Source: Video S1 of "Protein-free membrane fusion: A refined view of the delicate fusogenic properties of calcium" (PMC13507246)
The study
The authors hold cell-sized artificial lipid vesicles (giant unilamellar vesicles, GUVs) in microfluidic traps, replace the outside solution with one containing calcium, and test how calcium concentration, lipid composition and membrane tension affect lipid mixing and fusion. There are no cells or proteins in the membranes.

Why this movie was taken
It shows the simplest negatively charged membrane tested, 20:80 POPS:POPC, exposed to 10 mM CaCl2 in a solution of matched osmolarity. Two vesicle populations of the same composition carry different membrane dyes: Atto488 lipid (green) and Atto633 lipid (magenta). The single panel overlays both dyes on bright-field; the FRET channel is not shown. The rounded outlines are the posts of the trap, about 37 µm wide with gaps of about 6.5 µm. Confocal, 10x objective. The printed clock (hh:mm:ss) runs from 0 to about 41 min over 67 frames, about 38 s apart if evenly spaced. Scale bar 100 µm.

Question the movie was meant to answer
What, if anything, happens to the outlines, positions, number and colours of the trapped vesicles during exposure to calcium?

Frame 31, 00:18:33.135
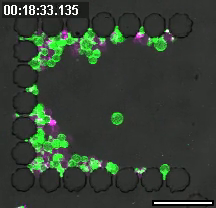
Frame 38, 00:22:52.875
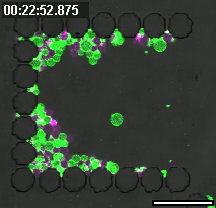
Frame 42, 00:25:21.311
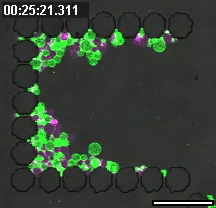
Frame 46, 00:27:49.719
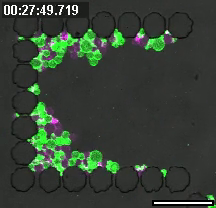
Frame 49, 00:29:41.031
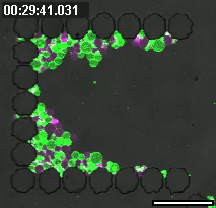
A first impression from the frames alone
Loss of one gap-plugging vesicle coincides with loosening of the packs and precedes release of the lone vesicle toward the lower wall. Seen: the round Atto488 vesicle at the last lower gap is present at 20:24 and reduced to a small plug by 21:01. Both packs begin easing off the posts at about 20:24. By 23:29 to 24:07 the lone vesicle, nearly fixed for about 23 min, moves toward the lower wall. The notes treat these events separately. Inference: the vesicles may be coupled through the fluid. A partly opened gap lowers resistance there, reduces the pressure drop across other plugged gaps and redirects flow, so one vesicle's failure could relax distant packs. A drop in pump pressure, with the rest coincidental, is the main alternative. The remaining plug limits how far the gap opened.

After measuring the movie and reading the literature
Packed vesicles loosen together after a squeeze
Packed artificial vesicles were first pressed harder into their trap, then one vesicle blocking a gap vanished and most of the packs slowly eased off, which fits a passing change in the driving flow better than the lost vesicle relieving the others, although flow itself was never measured.

The test that this claim needs, flow through each gap with a pump log, cannot be run on the movie. The one substitute came out against it: 0 of 2 gap-vesicle losses in mmc4 were followed by coordinated loosening. That membrane differs and its vesicles fuse, so the test is useful but not clean; one local sideways shift of 1.3 um did follow one loss.

Soft vesicles held at the walls of a trap act as a loose filter cake: liquid leaving through the gaps presses them in. The question is whether losing one vesicle lowered the push on the rest.

The loss is seen. The vesicle is intact at 20:24 and only a neck plug at 21:01, its green area falling from 132 to 56 px. The plug stays. The lone vesicle leaves after 22:53.

The loosening is seen, but later than claimed. Posts drift by about 1.1 um. After correction, 0 of 6 pack windows ease clearly at 20:24; easing first shows at 21:38. By f50, 5 of 6 are 2 to 6 um off the walls, and one has returned.

What came before matters most. Between 17:56 and 19:10, with the last gap plugged, 6 of 6 corrected windows moved towards the walls, by 0.6 to 6 um, the smallest near noise. Two further windows on the lower wall barely moved. Joint pack movement therefore occurred without any visible gap opening. A rise and fall in driving flow could link squeeze, loss and easing. That is inference, at about 55%: Methods give pump settings of 2 and 0.07 uL/min, and compliant chips respond slowly.

Several measurements speak against my reading. Easing follows the loss by one frame and never precedes it. The lower-left pack ends beyond its pre-squeeze place, so simple spring-back does not suffice. The lone vesicle ignores the squeeze. A video-coding step at f31 is not excluded. Coincidence therefore keeps about 25%.

Redirected flow is also not favoured by the lone vesicle: it went to the lower left, near x = 93, while the gap is at x about 165.

The source already notes 'occasional vesicle rearrangement and disappearance of a GUV' and vesicles escaping through gaps. The nearest other paper opened is on pore cross-talk in filtration (PMC6102238). What is left as new is only the order of events in one trap.

Verdict: 1 event, real; onset misdated; causal claim not supported, about 10%.

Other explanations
1. Loss of the gap vesicle relaxed distant packs (the first reader's claim), about 12%. For: easing is first seen one frame after the loss, and 5 of 6 windows stay eased. Against: the plug stayed; the packs had just moved a similar distance with no visible gap change; 0 of 2 losses in mmc4 were followed by it; the lone vesicle went away from this gap.
2. Separate events that coincided (vesicle rupture, pack rearrangement, a vesicle coming unstuck from the glass), about 25%. For: the lone vesicle left about 2 min after the loss; packs also shifted at other times (f21-22, and slowly f22-30); lower-left easing went past the earlier level. Against: the turn occurred at about the same time on more than one wall.
3. Stage drift, focus or video coding as main cause, about 8%. For: posts share a 1.1 um y shift; coding may sharpen the f31 step. Against: upper and lower packs moved in opposite directions relative to posts.
Whether the gap vesicle burst or squeezed through cannot be told. Green clumps below the wall at f35-36 are not diagnostic, since others passed at f22, f29, f31 and f33.

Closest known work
PMC13507246 (source, opened): notes the same disappearance and rearrangements; gives no order or coupling. PMC6102238, Pore cross-talk in colloidal filtration (nearest other paper, opened in passages): parallel pores influence one another as they clog at fixed pressure drop; there rigid colloids clog and particles redistribute, here a soft plug is lost and packs relax. PMC10673418 (opened in passages): slow settling of syringe-pump flow in compliant chips; no vesicles. Not opened, seen only as search summaries: PMC9803713, PMC7756778 and PMC7142477. Left as new: only the measured order, squeeze, loss, easing, in one trap; its cause is untested.

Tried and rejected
Whole-frame drift was misleading because the fixed clock and scale bar dominate. Default phase correlation of packs locked to false 2 px steps. First correlation tracker failed, repaired in a check. Neck retraction before the loss, as a pressure gauge: tip 179.7 at f31 to 179.3 at f34, too small against noise, so it supports neither side. Tracer specks as a flow meter: too few and not linkable at 37 s. Repeated frames: none seen at the event.

